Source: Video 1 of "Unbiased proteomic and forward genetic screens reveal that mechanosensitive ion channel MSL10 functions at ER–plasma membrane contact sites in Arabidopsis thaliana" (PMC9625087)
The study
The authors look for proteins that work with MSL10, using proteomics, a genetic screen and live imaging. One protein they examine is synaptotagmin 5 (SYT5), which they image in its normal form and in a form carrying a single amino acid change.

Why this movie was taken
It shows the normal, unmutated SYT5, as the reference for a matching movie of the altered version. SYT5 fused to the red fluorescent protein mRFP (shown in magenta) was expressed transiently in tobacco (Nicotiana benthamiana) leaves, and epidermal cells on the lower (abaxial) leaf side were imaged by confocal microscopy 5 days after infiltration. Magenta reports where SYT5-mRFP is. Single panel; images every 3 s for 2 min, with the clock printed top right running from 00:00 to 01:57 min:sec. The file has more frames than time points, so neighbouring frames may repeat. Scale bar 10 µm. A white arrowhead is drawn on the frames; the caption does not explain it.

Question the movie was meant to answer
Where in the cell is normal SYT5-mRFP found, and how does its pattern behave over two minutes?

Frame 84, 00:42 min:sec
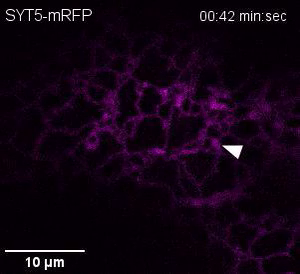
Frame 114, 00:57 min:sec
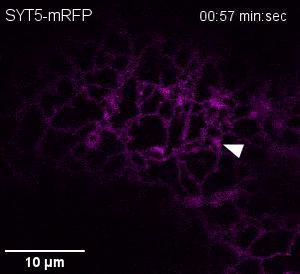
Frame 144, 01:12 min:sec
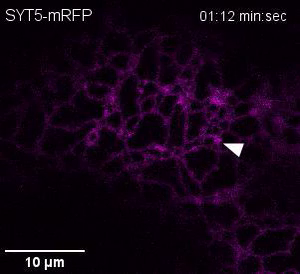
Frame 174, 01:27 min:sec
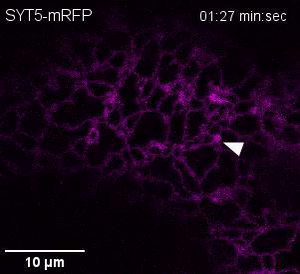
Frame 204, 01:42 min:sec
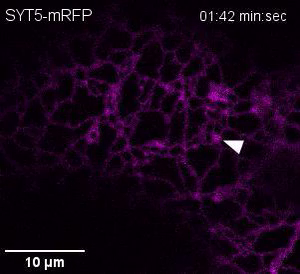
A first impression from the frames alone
SYT5-mRFP keeps a closed ring about 1–2 µm wide around an unlabelled core. Seen: a small ring, joined to the net, is recognisable from about 00:42 and clear at most later time points. A less resolved loop or patch occupies the same place from the start. Neighbouring meshes open, narrow and slant, but this one neither collapses nor fills, although it is among the smallest meshes and has a bright rim. Inference: the ER probably wraps something that holds the gap open, such as a stationary Golgi body, peroxisome, mitochondrion, plastid or stromule, or SYT5 borders another kind of plasma membrane contact. Known: in the same kind of leaf, SYT1 has been reported around enlarged VAP27 sites, so a similar SYT5 arrangement is plausible. One ring in one cell could also be an ordinary small mesh pinned at several junctions.

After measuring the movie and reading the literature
A lasting small ring in the ER net
One small, bright ring in the SYT5-labelled membrane net of a tobacco leaf cell stays open and in place for two minutes; a few other small gaps, in this cell and in one companion movie, last as long, so the ring alone does not show that anything holds it open.

What fills the ring could not be tested: none of the four movies has a core marker. The report therefore concerns one ring, in one cell, in the only movie of normal SYT5.

The ring is real. It lies left of the large central mesh and is present from the first of 40 distinct time points. A dark centre was found in 40 of 40, very shallow in a few; the rim was closed all round in 37 of 40. It is 1.23 µm across and moves with the specimen to within about 0.3 µm of the net's estimated drift, or 0.6 µm of the hand-placed arrowhead. Its rim brightens late, which is why the first reader saw it best in the second half.

Does it outlast ordinary meshes? I tracked small closed holes in all four movies. In this cell 3 of 18 early holes last at least 108 s, the ring among them; in the S66F movie 8 of 39 do, and in the two SYT7 movies 0 of 39 and 0 of 25, the first of these zeros rising to 3 with looser linking. So long life is not unique to the ring. But a size-matched test, added last, went partly the other way: among the smallest holes in this cell only 1 of 12 survives, and it is the ring, against 4 of 23 in S66F. The ring also ranks first of 27 profiled holes in brightness relative to its field and in isolation. In S66F, bright rims go with shorter lives. These results keep a special cause open; one chosen object cannot establish it.

The dim core needs no content. A simulated empty ring at the measured strand width gives a core-to-rim ratio that brackets the observed 0.43, although the simulation ignores background.

My best guess, about even odds, is a small mesh on a persistent, SYT5-rich patch of cortical ER. Persistent ER and SYT1 on stable spots of stationary ER in the same leaf type are published. Rivals are an ER cavity around Golgi, with published rings near 1.5 µm, ER around another organelle, or SYT5 bordering a VAP27 site as SYT1 does.

The paper reports dynamic tubules and persistent puncta. The figure of this experiment shows SYT5 with an ER marker and does not discuss rings. What is new is only one followed SYT5 ring of a known kind; a VAP27, Golgi or mitochondrial marker in the same cells would decide its cause.

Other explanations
1) ER cavity around a paused Golgi stack, about 17%. For: beaded rings of about 1.5 µm around Golgi stacks in ER cavities (PMC7322076). Against: those are described moving with streaming; this ring is fixed for 2 min. Untested: no Golgi marker.
2) ER around a stationary mitochondrion, peroxisome, plastid or plastid extension, about 15%. For: ER enmeshing each organelle is published (PMC8990311). Against: nothing specific seen; the gap looks small for a chloroplast (inference). Untested: no marker.
3) SYT5 bordering another contact site such as VAP27/NET3C, about 12%. For: SYT1 surrounds enlarged VAP27-1/NET3C sites in N. benthamiana (PMC5100027) and SYT5 complexes with SYT1 (PMC7337092). Against: the reported enlargement came with VAP27-1 and NET3C co-expressed; here only SYT5-mRFP is stated. Untested: no VAP27 marker.
4) Noise, compression, repeats or drift, about 3%. Against: checks. The remaining few per cent is left open.

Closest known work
Nearest: PMC5100027 (opened): SYT1-GFP in the same leaf type, on stable spots of stationary ER and around VAP27-1/NET3C sites. What is left as new: one SYT5 ring followed for 2 min, with nothing known about its core.
PMC7322076 (opened): about 1.5 µm beaded rings of exit sites around Golgi; same size and shape, other label, Arabidopsis, mobile.
PMC4033215 (opened): persistent tubules and cisternae in tobacco leaf with an ER luminal marker; no single ring in the passages read.
PMC8990311 (opened): ER around plastids, mitochondria and peroxisomes, with markers.
PMC7337092 (opened): SYT5-GFP beads-and-strings pattern, complex with SYT1; no ring in the passages read.
PMC6181054 (not available): only its title seen, in a reference list: synaptotagmin contact sites on immobile ER tubules.
PMC6408583 (abstract only): ring-shaped E-Syt1 contacts in animal cells, after store depletion.

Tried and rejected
Noise or repeated frames: rejected. Chance linking: rejected, null maximum 10 frames. 'Appears at 00:42': rejected, present from 0 s. 'No other mesh lasts': rejected, 2 others here, but upheld for the smallest basins in this cell, 1 of 12. 'Something must fill the grey core': not needed, by blur. Bright rims explain long life: no relation in this movie (rho -0.09, p 0.72, n 18) and the reverse in S66F (rho -0.43, n 39). Tracking settings: the ring and the 3-4 survivors here hold across settings that keep all hole sizes; the SYT7 zero does not, becoming 3 at looser settings.

